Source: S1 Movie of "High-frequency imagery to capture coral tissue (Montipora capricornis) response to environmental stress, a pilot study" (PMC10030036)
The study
The authors photograph one small colony of the stony coral Montipora capricornis (about 15 × 20 mm, bought from a local store) in a laboratory aquarium for 105 days, and use image analysis to follow its colour and the form of single polyps.

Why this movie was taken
It is the full visual record behind the analysis. Water temperature ranged between 26 and 32 °C, rising about 1 °C every 16 days (with a drop near day 60 from an electrical fault); lights were on 24 h a day and the coral was not fed. One third of the water was changed every 3 days and the aquarium wall was cleaned regularly. A camera with a macro lens took a colour photograph every 2 min; there is no fluorescent marker. After a title card with logos there is one panel, with a day counter above and "3000x playback" below; use the counter for timing. No scale bar is visible in the supplied frames. Whether the movie frames are colour-corrected is not stated.

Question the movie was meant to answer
Do the colour and surface form of the coral change under these conditions, and if so when, where and how?

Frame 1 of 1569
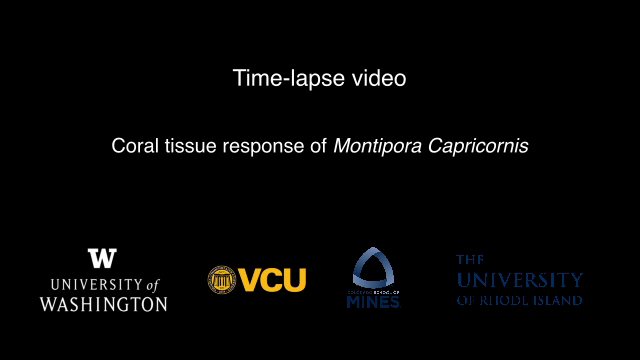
The system is a small colony of *Montipora capricornis*, a thin living sheet over a porous aragonite skeleton. Each polyp sits in a tiny cup, and shared tissue, the coenosarc, links the polyps through gastrovascular canals. In stony corals generally, the inner gastrodermal cells house symbiotic dinoflagellates (Symbiodiniaceae), whose photosynthesis supplies most of the host's energy and whose pigments give much of the tissue's brown; host pigment proteins can add other hues. Polyps extend or withdraw by working muscle against water pressure in the gut cavity.

This unfed colony must live largely on its symbionts, while slow warming and unbroken light press on that partnership and remove the day–night cue. In other corals, heat and excess light damage algal photosynthesis, raise reactive oxygen and lead to loss of algae or their pigment: bleaching. Colour can therefore report symbiont and pigment content, though not separate them, and surface form can report polyp expansion, retraction or tissue thinning. With warming, light and starvation combined in one colony, no single cause can be isolated.

The coral's state is still unknown: this frame is only the title card, so its starting colour and polyp posture must come from the first photographs.

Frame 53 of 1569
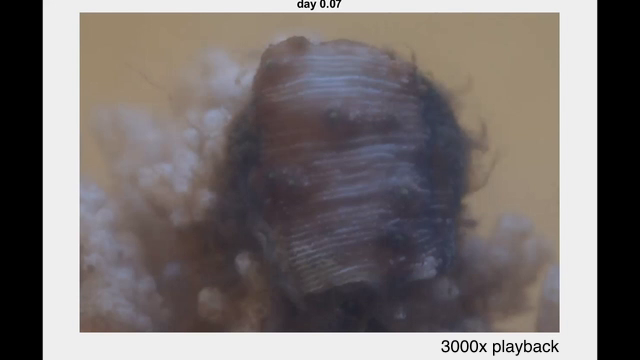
The colony begins pigmented: at day 0.07 reddish-brown tissue covers most of the exposed face, consistent with a gastrodermis still holding symbionts and their pigments, though host pigments may contribute. This is the baseline for judging any paling, but brown colour alone does not show that photosynthesis is healthy.

Fine, pale, nearly parallel ridges cross the face, probably skeletal relief showing through thin coenosarc. They could be growth ridges or marks left when the fragment was cut; one photograph cannot tell. The ridges are sharpest in the paler, greenish lower margin, where tissue may be thinner or filmed with algae, so that paleness should not yet be called bleaching. A few small dark spots and speckled clusters are probably polyps, with no clearly spread tentacle crowns, so their posture is uncertain.

Dark tufts with loose filaments fringe the sides, probably turf algae. They would be a potential competitor for space, and their colour must be kept apart from the coral's.

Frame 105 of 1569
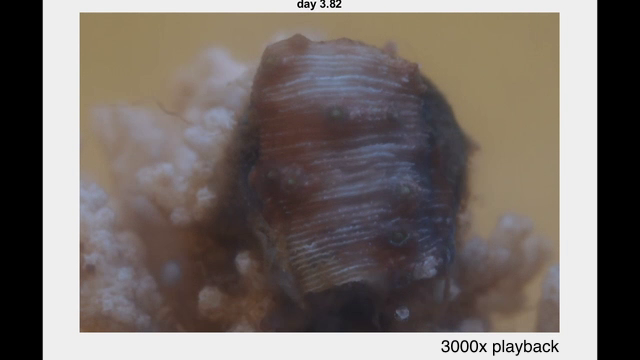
The polyps are alive and changing posture while the colony keeps its pigment. One of the dark spots low on the face now reads clearly as a polyp: by day 1.32 it opens a ring around its central disc, probably the tentacle crown. The ring is clear again at day 2.57, drawn in at day 3.19 and partly out at day 3.82. Such reversible cycles fit muscle working against gut water pressure. These moments are too far apart to show a rhythm under constant light, or to tie opening to any trigger.

The tissue looks redder and crisper, but the whole scene lost its initial haze, so clearer water or a cleaner wall explains this better than new pigment. No bleaching is evident, and the ridges hold their positions, as skeletal relief would.

The algal fringe loses its long loose filaments, mostly early on. Grazing, detachment or cleaning could be responsible. A thin, bending strand beside the colony changes position, possibly a worm or a drifting filament.

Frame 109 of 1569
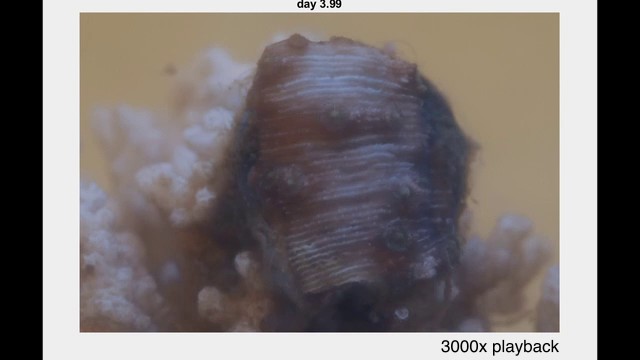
Several polyps expand over about four hours, in the same step in which the tank seems to have been serviced. At day 3.82 the low polyp is a compact ring around its disc. By day 3.99 it sits in a much wider, soft-edged halo, probably spread tentacles. The polyp high on the face changes from a tight dark spot to a broader, fainter patch, and one near the opposite edge also looks rounder and fuller. The adjacent ridges stay readable, so softer focus alone does not explain the halos.

In corals generally, closing the mouth and pumping water into the gut with cilia inflates the polyps while their muscles relax. The backdrop brightens by about 9% and the scene turns hazier at this same step, as cleaning the wall and changing part of the water would do. Stirred-up particles, flow or new water is therefore a likely shared cue, though the servicing itself is not shown and signals through the coenosarc could also help spread the response.

The tissue looks duller, but so does everything else in the hazier water, so this is not evidence of bleaching. The algal fringe looks fluffier, with fine filaments visible again.

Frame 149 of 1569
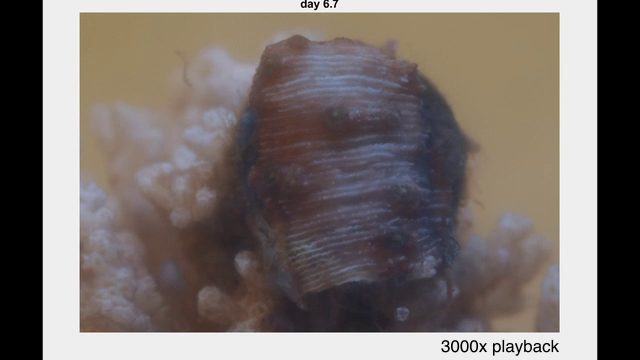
The polyps keep cycling between open and drawn-in postures, and not always together. The wide halos of day 3.99 have shrunk again by day 4.2 as the haze begins to clear, so that shared expansion lasted only hours. The low polyp is compact around days 4.8–5.2, shows a broad ring around its disc at days 5.86 and 6.28, while the polyp high on the face is a dark spot with a small greenish centre, and by day 6.7 the low polyp has lost its clear ring too. Between disturbances of the water, then, each polyp's own muscles and gut pressure probably set much of its posture. The greenish centre is probably the oral disc, perhaps coloured by host pigments.

The slower change is on the colony's flank. Dark tufts thin there, and a smooth bluish patch, barely visible at day 3.99, becomes a distinct strip by day 6.7. It could be a biofilm, pigmented coral tissue or a surface uncovered as algae detached; colour alone cannot decide.

The face keeps its reddish-brown pigment and its ridges, so there is still no sign of bleaching. A thin, bent strand, possibly a worm or filament, is again visible beside the colony at day 6.7.

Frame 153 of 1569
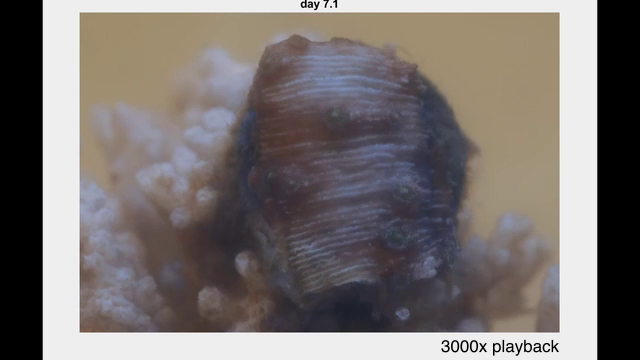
The polyps reopen together and then partly draw in within about ten hours, again around a probable tank servicing. By day 6.89 the low polyp has regained a broad ring around its disc, and a polyp near the flank with the bluish strip spreads into a pale, speckled halo, probably its tentacle crown. By day 7.1 that halo has shrunk to small greenish spots, and the low polyp is a sharper, more compact ring. Inflation followed by muscular withdrawal would fit, though haze at day 6.89 exaggerates the soft edges.

The backdrop brightens abruptly and the water turns hazy at day 6.89, just as at day 3.99 and close to the stated three-day interval between water changes. That repeat makes the water change or wall cleaning the likeliest shared trigger, acting on polyps that otherwise move largely on their own.

Greenish centres now show in several polyps, which supports pigmented oral discs as a general feature here; green host proteins are possible, but reflected colour cannot identify them.

The bluish flank strip persists, so it is not a passing shadow. The coral's duller red accompanies a colour shift across the whole scene, so it is not evidence of bleaching. The thin strand is gone by day 6.89, still compatible with a worm or a drifting filament.

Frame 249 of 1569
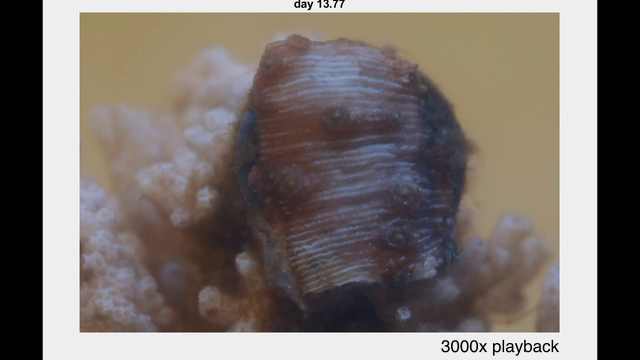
The colony still holds most of its pigment after almost two weeks, but one sharply bounded pale patch has opened in the tissue near its top. That area was already paler; from about day 12.7 a distinct edge appears, and by day 13.77 a rounded patch roughly 3.5 mm wide (taking the colony as 20 mm tall) is evenly whitish between the ridges while reddish tissue continues right up to its border. So abrupt an edge suggests local tissue loss or local bleaching rather than a general fading; a thin covering film is less likely. If warming followed the stated schedule, the water has probably risen by less than about 1 °C, so heat alone is an unlikely cause.

Elsewhere the richer red follows clearer water from about day 11 and is not evidence of added pigment.

The polyps keep adjusting posture without a net trend. They broaden together at day 10.86, when the tank again turns brighter. The low polyp then shows a clear ring at day 11.48, loses it at 12.52 and is a compact ring again at 13.77. Repeated reopening argues against lasting withdrawal.

On the flank, the bluish strip is now sharply bounded above a pale, film-like edge. Thin filaments come and go beside it.

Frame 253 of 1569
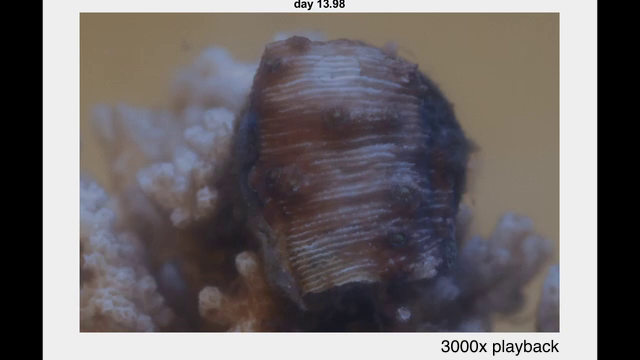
The low polyp draws in over about five hours as the light on the colony drops. At day 13.77 it is a round disc with a pale rim; by day 13.98 it is a dark spot with a small greenish centre, and the small ring at the lower edge can no longer be made out. The polyp just above the low one keeps its disc but only part of its rim, and those higher up and at the flank change less, so this is not a full colony-wide closure. Retractor muscles expelling gut water would do this.

The backdrop dims by about 14% between the two photographs, in a tank meant to be lit evenly day and night. Shading, the lower light itself or someone disturbing the tank could have triggered the withdrawal, but one event cannot show it. Nearby ridges stay crisp, so blur does not explain the lost rings, though dimmer light may hide pale rims.

The coral has not visibly lost more pigment: its darker face comes with the dimming of the whole scene, and the pale patch near the top keeps its outline. The bluish strip also looks darker and less sharply bounded, so its apparent edge depends partly on lighting. The algal tufts on the opposite flank keep their general extent.

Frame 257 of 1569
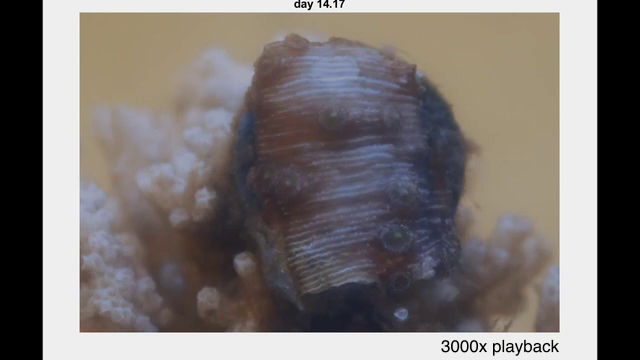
The polyps inflate together within about five hours of the dimming, so the withdrawal at day 13.98 was brief and their muscles and gut pressure still recover readily. By day 14.17 the low polyp has gone from a small dark spot to a broad disc a little over twice as wide, with a speckled rim, probably its tentacle crown, covering the ridges beneath it. The small ring at the colony edge below it opens. The polyp high on the face and its neighbour become rounded, rimmed patches, the one just above the low polyp spreads into a pale crown, and the one near the bluish flank becomes a speckled halo.

The scene is suddenly brighter and hazier, as it was at days 3.99, 6.89 and 10.86. Broad crowns have come with each of these steps, which are 3–4 days apart and so fit the tank's water changes and wall cleaning. Stirred particles, fresh water or flow is therefore the best-supported shared cue; coenosarc signalling may contribute but is not needed. Brighter light may help reveal the rims, but it cannot explain wider discs.

The face keeps its reddish-brown pigment and the pale patch near the top keeps its sharp border. The bluish strip looks brighter again along with the whole scene, so it has not clearly grown.

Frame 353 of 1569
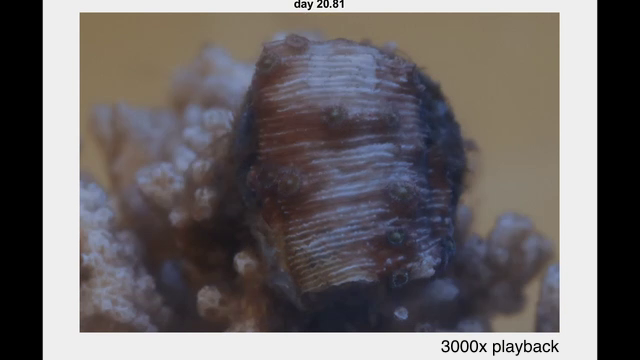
The colony is losing tissue or pigment along a slowly moving edge while most of its polyps still work. The pale patch near its top has widened to about 5 mm: its sharp border advances from day 14.17 to 20.81 at roughly 0.2 mm a day, ahead of it lies reddish tissue and behind it evenly white ridges with small dark pits. A creeping border that leaves white relief fits progressive tissue loss better than a general bleaching; in other *Montipora*, tissue-loss lesions also advance as fronts over exposed skeleton (PMC3466290), but nothing here shows a pathogen. The ridges across the middle of the face also become paler without a sharp edge, while the lower margin does not, so thinning or pigment loss has begun there too. The stated schedule would have warmed the water by only a little over 1 °C.

The low polyp is compact at day 15.21, open from 16.46 to 18.52, drawn in around 19, open again by 20.18–20.6, and a small dark spot at 20.81, when the scene dims as it did at day 13.98. Polyps near the flank and at the lower edge keep their rims then. Crowns broaden again at day 17.89 with another brighter, hazier step.

Beside the colony, thin strands reach out on day 16.46 and are gone by 18.72, perhaps a hidden animal or drifting filaments.

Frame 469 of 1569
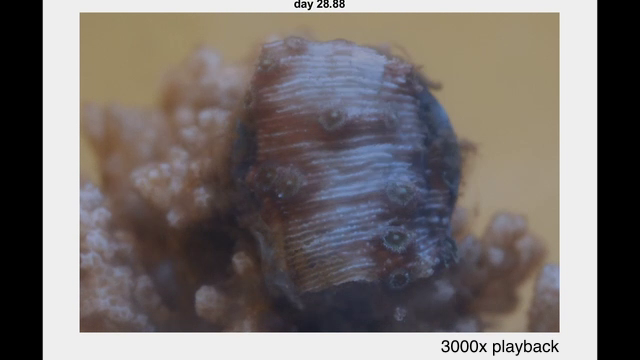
The colony goes on losing tissue or pigment from its face while its polyps still inflate. The border of the white patch near the top creeps a further half-millimetre or so and then stops by about day 27, beside a reddish knob of tissue at the edge. The middle of the face keeps whitening between its ridges, and reddish-brown is increasingly confined to the flank and to halos around the polyps. Haze varies, but the lower margin does not whiten with it, so this is a real local change. The polyps and the tissue around them are surviving longest, after nearly 2 °C of scheduled warming.

The low polyp reopens by day 20.96 and mostly shows a broad, scalloped crown, probably tentacles around a greenish oral disc. The high polyp spreads a pale crown at days 20.96, 24.89 and 27.84, each at a brighter, hazier step that fits tank servicing, and is smaller between most of them.

On the flank opposite the earlier bluish strip, dark tufts recede between days 20.81 and 28.88, leaving a smooth bluish curve. This supports uncovering of an underlying surface; whether that is coral tissue, biofilm or bare substrate is unclear. Detachment, grazing or maintenance could remove the algae, and coral overgrowth is not shown.

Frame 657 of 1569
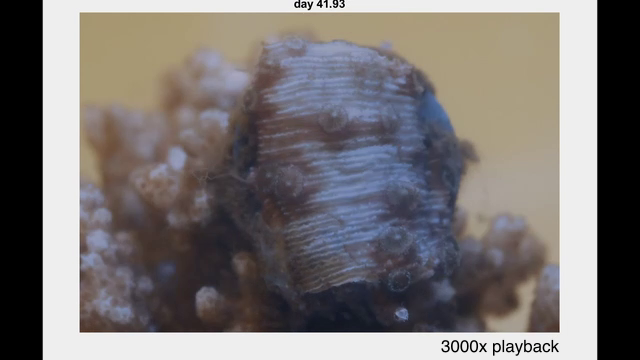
The colony's living tissue is shrinking toward its polyps, after a scheduled warming of about 2.6 °C. The middle of the face whitens further, and the red band beside the high polyp becomes slightly paler through day 38. Part of the greyer look after that is a colour shift of the whole scene at days 38.8–39, so the exact loss is uncertain. On the lower face a thin dark line appears by about day 38, with reddish tissue on the side of the low polyp and tan or bare-looking ridges on the other. It creeps toward the polyp by day 41.93, as a retreating tissue margin would; a filament lying there is less likely.

The white patch near the top gathers tan flecks from about day 35 and is clearly mottled by day 39.4, blurring its old border. Algal film settling on exposed skeleton fits well, and supports tissue loss there.

The polyps still inflate. The high polyp repeatedly opens a pale crown, for example at days 31.95 and 34.88, and at day 41.93 it, the low polyp and their neighbours are all broad halos. Each of these moments is a brighter, hazier step that fits servicing of the tank. Stretched tissue spreads its pigment over more area, so paler crowns need not have lost algae. Thin strands again reach out beside the colony.

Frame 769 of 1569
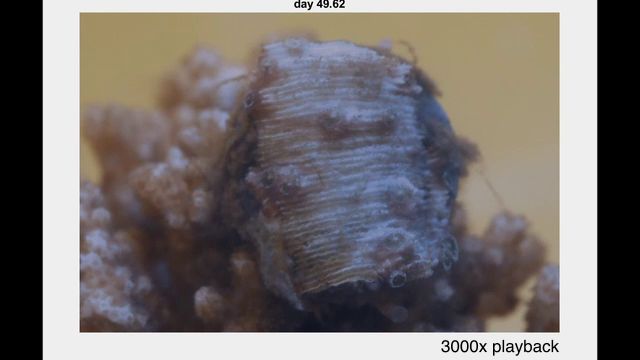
The tissue margins are closing in on the polyps, as the stated schedule passes about 3 °C of warming. The thin dark line on the lower face advances toward the low polyp at about 0.2 mm a day, with tan ridges behind it and reddish tissue ahead. Faint, stepped lines also cross the middle of the face around days 42–44, and by day 49.62 a short arc stands beside the flank cluster. From about day 47.7 the tops of the mounds bearing the cluster and the low polyp turn bare white while red remains below them. Moving borders that leave white relief point to tissue being lost, in addition to any bleaching.

The reddish-brown band beside the high polyp fades gradually and is grey-brown in part by day 49.62. Loss of symbionts or pigment, thinning tissue or a surface film could all contribute there.

The polyps in the shrinking tissue still work. They broaden at day 45.86 with another brighter, hazier step. At day 49.62 the low polyp still spreads a pale crown around its greenish disc, and the small polyp at the lower edge opens a dark centre ringed by tentacle-like beads, while the one above the low polyp is only a blurred patch.

A pale, film-like flap becomes more distinct below the lower flank from day 45.68, perhaps biofilm, mucus or loose algal growth.

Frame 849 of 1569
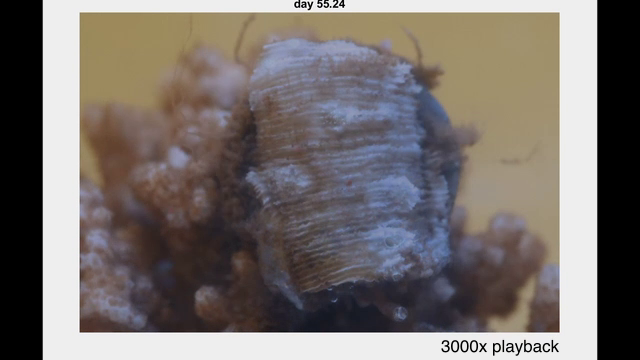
The coral loses most of its remaining tissue in about five days, ending a retreat that had been closing in on the polyps. The reddish tissue disappears patch by patch, leaving rough, white, ridged mounds that look like bare skeleton. The flank cluster and the polyp above the low one lose most of their red by day 51.5. The band by the high polyp fades more slowly, and remnants beside the low polyp last until about day 54–55.

Two polyps hold out longest. The low polyp still spreads a pale crown at days 50.04 and 50.46, then shrinks to a small rimmed pit in a white mound from day 50.87 onward. The small polyp at the lower edge still widens and narrows its beaded ring up to about day 53.8 and is a small remnant by 54.83. No full crown reopens after day 50.5 on the face, so simple retraction, which earlier reversed within hours to days, no longer explains their absence.

Bleached tissue would remain as a translucent skin, so the sharp relief favours sloughing or necrosis, though very thin tissue could remain. After about 3.4 °C of scheduled warming, unbroken light and starvation, failing energy supply and oxidative damage are plausible causes.

The tan between ridges is probably algal film, not recovered pigment. The first small bubbles hang under the lower edge at day 55.24.

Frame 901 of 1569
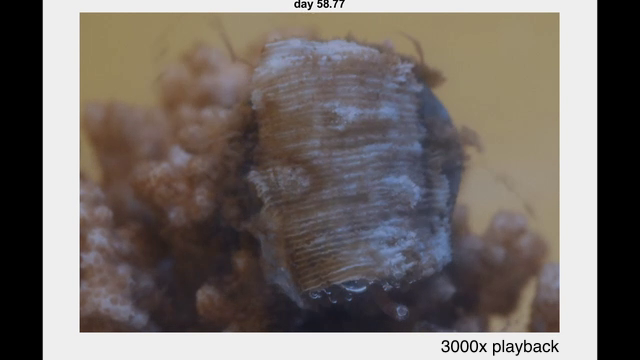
The bare skeleton is probably being colonised by microalgae. The exposed mounds lose their whiteness gradually, most clearly the one at the flank where the polyp cluster stood: by day 58.77 it is largely tan-brown with a darker reddish rim, and only pale grains and ridge crests are left. The other mounds dull more slowly. Although the scene is slightly dimmer, brown gains on white unevenly, which favours a growing film over lighting alone. In other corals, turf algae settle quickly on newly exposed skeleton (PMC12007495), and unbroken light would help them here.

The last traces of polyp form go too: the low polyp's rimmed pit, still visible at day 55.66, has merged into a crumbly white mound by day 56.5. No crown reopens, so coral recovery is not shown and tissue loss looks increasingly lasting after about 3.7 °C of scheduled warming.

Gas bubbles hang under the lower edge up to day 56.06, are almost gone by 56.5, and return more numerous by day 58.77. The earlier set shrinks after a brighter, hazier step at day 55.85 that fits a water change. Photosynthetic oxygen is a plausible source, but air drawn in by the aquarium pump could also be trapped there.

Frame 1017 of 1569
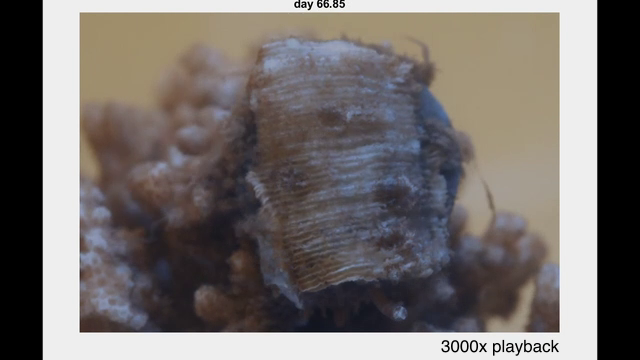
The former polyp sites are darkening from within, so the pale mounds are either being recolonised or losing their crust. Between days 60.03 and 62.74, reddish-brown patches spread through the mound above the low polyp's site and through the low polyp's own mound, while a brown hollow deepens at the high polyp's site. The flank cluster's speckled mound largely disappears between about days 61.9 and 63.6. Change then slows, but by day 66.85 the remaining pale crust is further reduced.

Algae or cyanobacteria filling the sheltered cups is likeliest, perhaps with crust detaching or being grazed away. Regrowth from tissue surviving inside the skeleton is possible in principle: *Montipora* skeleton is perforate and can shelter living tissue (PMC12007495). No tentacle crown is visible, so recovery is not shown.

The bubbles under the lower edge grow to their largest at about days 59.0–59.2, then shrink and are gone by day 60.65. The decline begins at another brighter, hazier step that fits a water change, so replacing gas-rich water, or restoring the water level, explains it well. The reported temperature drop near day 60 could add to it by slowing photosynthesis and making gas more soluble, and might have eased coral stress had tissue remained.

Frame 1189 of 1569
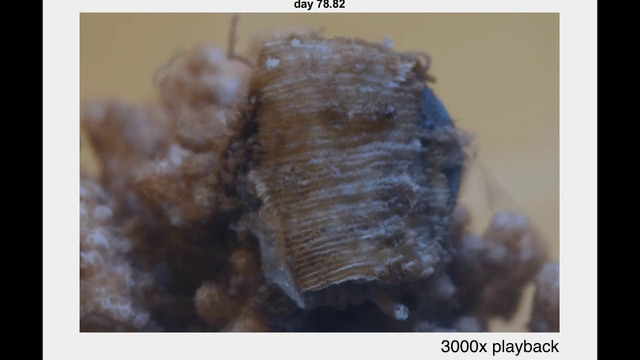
The colony's exposed skeleton is probably passing further to an algal film, with no sign that coral tissue is recovering. Brown spreads over the upper ridges mostly from about day 72.65, dulling the formerly pale top, while lower ridge crests stay pale. One compact white spot near the upper corner stands out as its surroundings darken; it could be clean skeleton or a small calcareous settler.

The dark patches at former polyp sites do not simply keep filling. The one nearest the flank is darkest around days 68.73–70.78, then turns greyer and mottled by day 78.82; the high polyp's hollow loses its rounded outline as a second dark spot appears along its crust. No tentacle crown opens. Patchy algal turnover, grazing or sediment fits this better than the tissue regrowth I left open, though surviving tissue cannot be excluded.

Bubbles return under the lower edge at day 76.74 and are gone by 78.82. Thin strands reach out from both sides at different times, consistent with mobile animals sheltering around the colony.

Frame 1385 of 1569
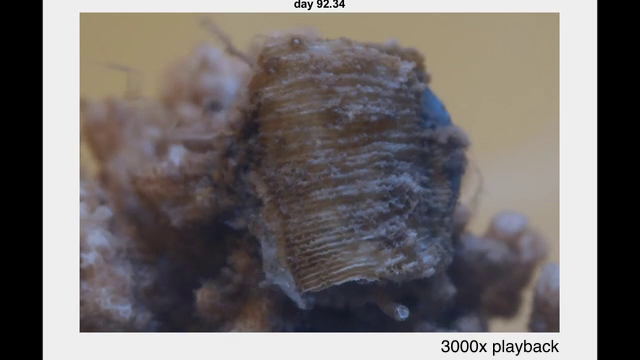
The former coral surface is now mostly a slowly changing film community, with no sign that the coral is returning. No tentacle crown opens, even though the stated warming schedule puts the water near the top of its range. The old polyp sites keep their rough, lacy relief, but the high polyp's hollow becomes less distinct as pale, fuzzy material and mottled brown replace it. Algal growth, trapped sediment or grazing could all contribute.

The white spot near the upper corner stays clear to about day 86, fades by day 87.15 and is a brownish patch by day 92.34. Overgrown bare skeleton fits this better than a growing calcareous settler, though a settler could have died or been fouled.

Bubbles under the lower edge rise and fall in a cycle. They swell during the last day or so before each brighter, hazier step that marks a probable water change, at days 80.28, 83.81, 87.35 and 90.88, and shrink over the day or two after it. Oxygen from the algal film building up in ageing water could do this, and so could air drawn in as evaporation lowers the water; the movie cannot separate them. Strands keep extending, coiling and withdrawing on both sides, consistent with sheltering animals still active after the coral's polyps have gone.

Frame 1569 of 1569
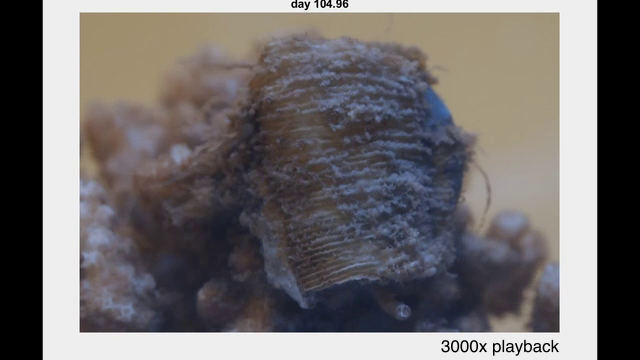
The coral shows no recovery by the end: no tentacle crown opens and no reddish tissue returns. The film community on its skeleton is still slowly changing. Pale, grainy material builds along the upper ridges by day 104.96 even though the scene dims, while brown persists between them. Detritus caught in algal turf is likely; mineral crust is possible. The browns look greyer partly because the whole scene turns bluer at day 94.17. The high polyp's hollow is no longer distinct, whereas the low polyp's site keeps its lacy relief.

Bubbles under the lower edge swell to day 94.0–94.2, shrink after the servicing step at day 94.17 and are gone by 95.84; they do not return around the next step at day 97.88, so the gas source has weakened or the tank's air supply has changed. The pale ring below the edge stays at the tip of a stalk throughout, so it is probably a tube-dwelling animal such as a worm or vermetid snail. The smooth bluish surface on the flank is still there long after the coral's tissue has gone, so it is probably substrate or mount rather than living coral.

Overall, tissue was lost in stages: a creeping white patch from about day 13, retreat toward the polyps into the forties, and final loss around days 50–55. Warming, constant light, starvation, disease and handling cannot be separated.

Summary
*Montipora* is a thin tissue sheet over porous skeleton. Its polyps inflate by muscle and gut-water pressure, and in stony corals generally the gastrodermal algae supply most of the energy. This unfed colony depended largely on them.

Polyps opened and withdrew over hours, often individually, but spread broad crowns together every 3–4 days, when the scene turned suddenly brighter and hazier, as a water change and wall cleaning would cause. Tissue was lost in stages. From about day 13 a sharp-edged white patch near the top grew at roughly 0.2 mm a day until about day 27. From about day 15 the middle of the face whitened gradually, leaving red tissue around the polyps and flank. From about day 38 a thin boundary crept toward the low polyp at a similar speed, and around days 50–55 the last red tissue and polyps disappeared. Progressive tissue loss is likelier than simple bleaching, because borders were sharp and left bare-looking relief.

Brown film, probably algal, covered the exposed skeleton. Former polyp sites darkened around days 60–63 without visible recovery, and pale grainy material had accumulated by day 104.96.

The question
The movie answers partly. It clearly shows that colour and form change, and roughly when and where: a spreading pale patch (frames 249–469), whitening of the middle face with polyps still cycling (frames 353–657), retreat toward the polyps (frames 657–769), and loss of the last crowns (frame 849). Bare-looking relief and tan film remain at day 58.77 (frame 901).

How it happened is less clear. Photographs cannot separate loss of algae, loss of pigment and tissue thinning where edges are soft, and haze and scene-wide colour shifts make small changes unreliable. Later brown is probably film, not recovery. The first patch appeared when the stated schedule had added less than 1 °C, so heat alone is an unlikely start. One colony without a control cannot separate warming, constant light, starvation, disease and handling.

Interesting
1. Polyps outlasted the tissue between them. The low polyp still spread a crown at day 50.46 and the small one at the lower edge moved until about day 53.8, in shrinking islands of tissue. Polyp tissue may be thicker or better supplied; I am confident of the order, not the reason. Histology and fluorometry across the moving border, in replicate colonies with controls, would test this.

2. Shared expansion followed the tank's servicing, not an obvious internal rhythm. At 13 such steps to day 46, three polyps on the face paled and broadened while tissue without polyps hardly changed. Confidence in the timing is high; particles, flow or new water could be the cue. Logged servicing, with mock cleaning, clean water and suspended food given separately, would tell.

3. The knobbly surroundings darkened mostly between about days 17 and 35, before the coral's final collapse but while the white patch was spreading. Algae could have helped kill the tissue or merely shared its conditions; confidence is low. A colour card, nutrient records, microbial sequencing, and replicates with and without algal removal would separate these.

